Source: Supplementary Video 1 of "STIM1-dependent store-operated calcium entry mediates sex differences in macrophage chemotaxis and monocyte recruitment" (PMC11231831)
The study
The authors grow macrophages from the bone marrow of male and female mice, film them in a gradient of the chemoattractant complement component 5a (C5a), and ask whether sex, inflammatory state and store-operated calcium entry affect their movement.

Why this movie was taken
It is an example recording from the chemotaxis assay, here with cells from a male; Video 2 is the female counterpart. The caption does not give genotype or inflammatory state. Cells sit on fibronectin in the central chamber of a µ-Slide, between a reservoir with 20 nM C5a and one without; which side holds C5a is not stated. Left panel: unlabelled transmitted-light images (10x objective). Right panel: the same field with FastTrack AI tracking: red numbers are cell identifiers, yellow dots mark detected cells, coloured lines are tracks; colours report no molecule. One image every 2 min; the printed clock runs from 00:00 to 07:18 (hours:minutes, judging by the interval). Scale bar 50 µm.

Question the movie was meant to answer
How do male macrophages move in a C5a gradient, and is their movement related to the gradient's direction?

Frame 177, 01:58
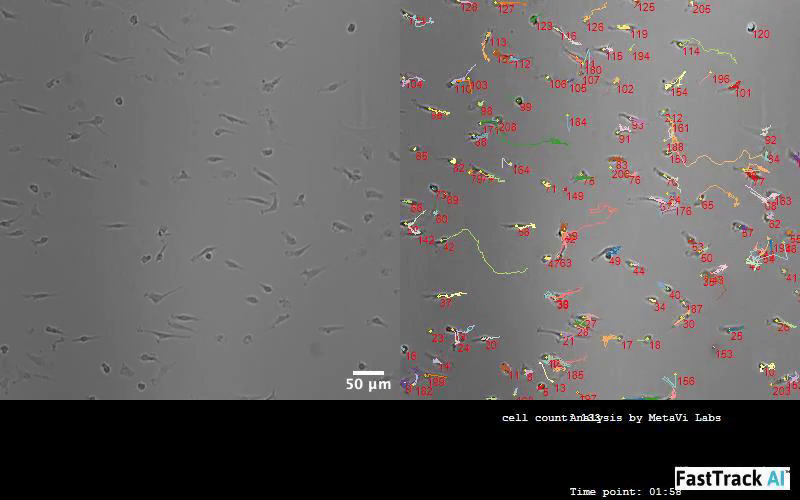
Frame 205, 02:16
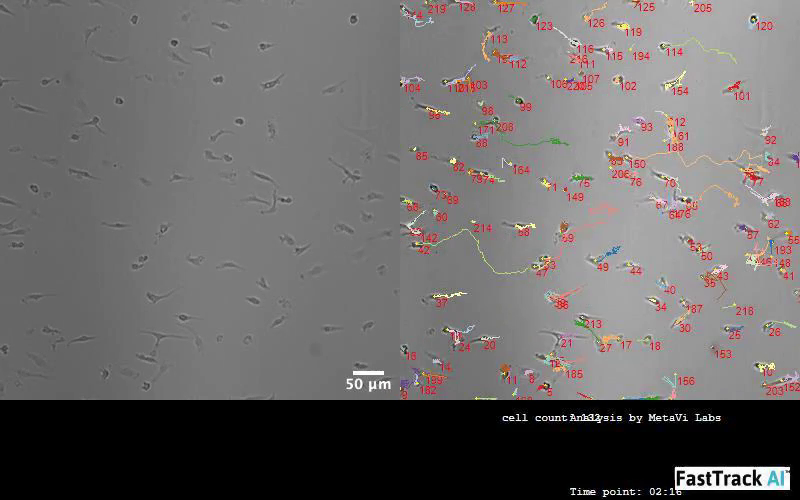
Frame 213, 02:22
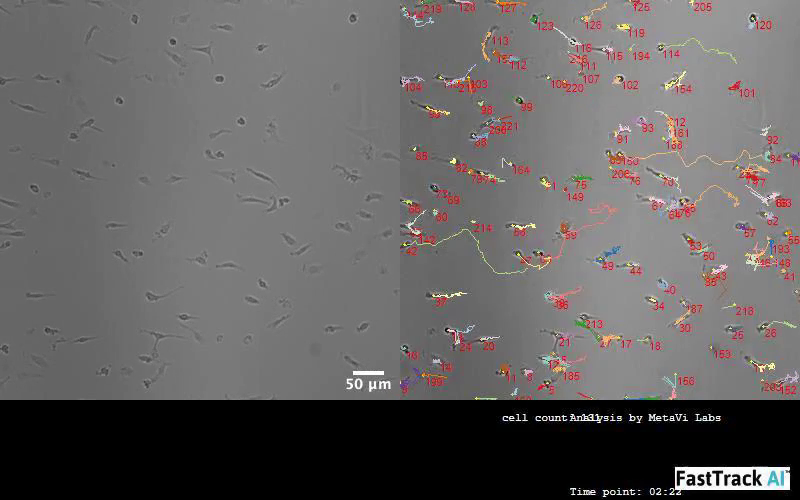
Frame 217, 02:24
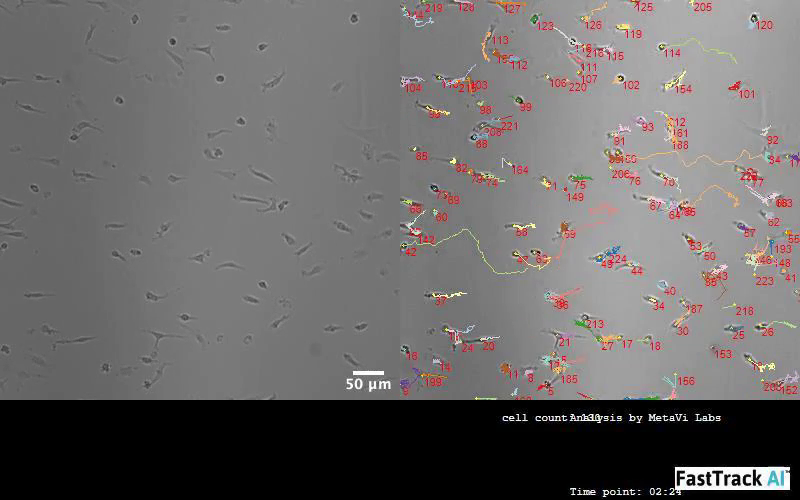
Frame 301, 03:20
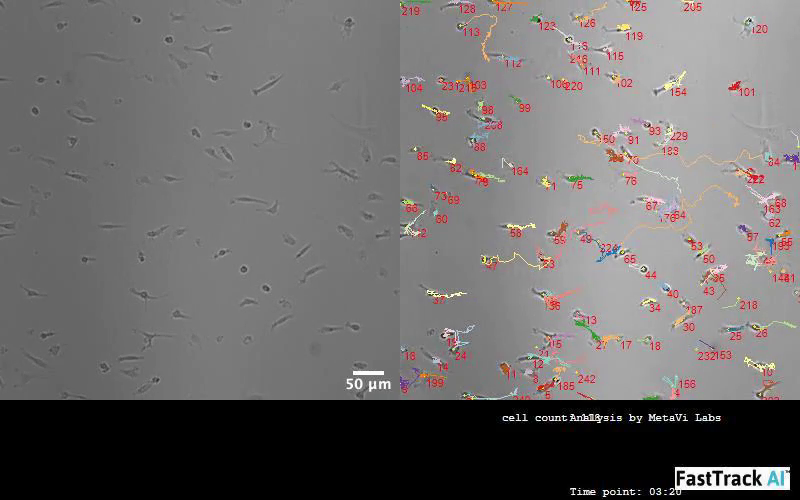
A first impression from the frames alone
Possible relay: a traveller arrives and stops, then a cell on the leading side departs along the same heading. Seen: 63 reaches 47 by about 01:58 and goes compact, then 47, local for about two hours, moves off by 02:22. 70 reaches 83 by 03:20, and elongated 247 leaves that pair by 05:04. 49 joins the cluster by about 05:22, and 281 then extends from its leading side. 65 arrives by about 06:40, and 302 pulls ahead by 06:56. Inference: arrival may trigger departure, through contact-induced polarity, a secreted secondary attractant, or local C5a removal that steepens the gradient for the cell in front. The simplest alternative is that the tracker swaps identities and the arriving cell slides through. Lags differ widely between cases and one case is ambiguous, so this is a pattern to test.

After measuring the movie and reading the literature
Apparent macrophage relay comes from swapped tracker labels
In all four reported meetings, the macrophage that seems to be set off by a newcomer is the newcomer itself, or a cell that had already left, carrying a swapped or new tracker number.

What is missing comes first: no dye marks cell identity, no receptor was blocked, and the four listed meetings were judged by close viewing and blob positions because the automatic test did not score them as complete events.

Male macrophages crawl leftward, the C5a-rich side as the paper plots it. The first reader saw travellers stop at slow cells, after which a cell on the leading side left. In 0 of 4 cases does a resident leave that way.

In the first meeting the resident is a compact two-lobed body. The traveller touches it, rounds up, slips beneath and leaves with its tail behind; the body stays. Two dark objects are measurable at all 21 time points. In the annotated panel both numbers sit on one spot, then the traveller leaves with the resident's number. In the second, a dark traveller slides along a pale resident, which stays within about 10 pixels for more than three hours; the new number 247 ends on the traveller. In the third, a pale arriver overtakes the cell ahead and is renumbered 281; outlines merge at times, so this is the least certain. In the fourth, 302 is 281 again, which had left before the supposed trigger arrived.

Across the unlabelled field, 1 of 22 visited slow cells moved more than 24 µm in 40 minutes, where matched isolated cells predict 0.96; in the female film 0 of 6. Exchanging identities on purpose at the same contacts makes 14 of 21 appear to leave. Swaps are therefore enough to make the pattern, and in the first two cases they are seen.

Three things count against a complete dismissal. Visited male cells shifted a little more than matched ones (4.78 against 3.33 pixels, P=0.05), though not clearly more than crowded ones (P=0.11) and not more leftward (P=0.34). The resident of the fourth case moved about 17 pixels after 65 arrived, following an opposite shift. Five events were lost when tracks ended. A weak nudge is thus possible; its cause is untested.

One incidental event: the two-lobed body is later towed about 100 µm by a passing cell and disappears, one example only.

The paper's assay figures 1, 4, 5 and 6 and the passages read show no relay and do not discuss swaps. Macrophage C5a depletion is known. What remains is practical: in this film, tracks running through contacts need checking by eye. Effects on the paper's averages were not tested.

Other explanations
1. Contact, secretion or C5a removal triggers the neighbour. For: visited male cells shift slightly more (4.78 against 3.33 px, P=0.05); the resident of case 4 moves about 17 px after 65 arrives; C5a depletion is real (PMC13061319). Against: departures 1 of 22 male and 0 of 6 female, as expected from matched controls; leftward shift not different (median -1.83 against -1.55 px, P=0.34); the excess shrinks against crowded controls (P=0.11). Probability that it explains the listed departures 0.03; that a weak nudge exists in this film about 0.1.
2. Chance departure of the resident. Against: in cases 1 and 2 the resident remains. Probability 0.02.
3. Towing. The two-lobed body moves about 60 px (~100 µm) in 1.7 h joined to the rear of a passing cell and is gone by frame 551. One example; dying or eaten is inference. It is not a relay.

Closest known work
PMC13061319 (opened, passages read) is the nearest: mouse bone-marrow macrophages deplete C5a and form a front wave; LTB4 or other secondary attractants are suggested as possible. Same cell and attractant; differs as a population gradient effect, with nothing on departure after contact. After it, nothing biological is left as new here. PMC5161303 (abstract only): walking past one another is a listed collision outcome, as seen here. PMC8262914 (abstract only): LTB4 in neutrophils. PMC12407788 and PMC12485842 (abstracts only): identity errors when similar animals meet, the same class of tracking error.

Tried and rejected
Splices, repeats and drift. Linking with and without appearance cost: 1 of 22 and 1 of 20. The only counted departure, frame 361 near (57,350): slow shift by eye. My first control compared unmatched cell-times (4.78 against 2.70 px); replaced by controls matched for earlier displacement, path length and time. My earlier 14 of 22 for swapped events was a miscount: 21 are measurable.

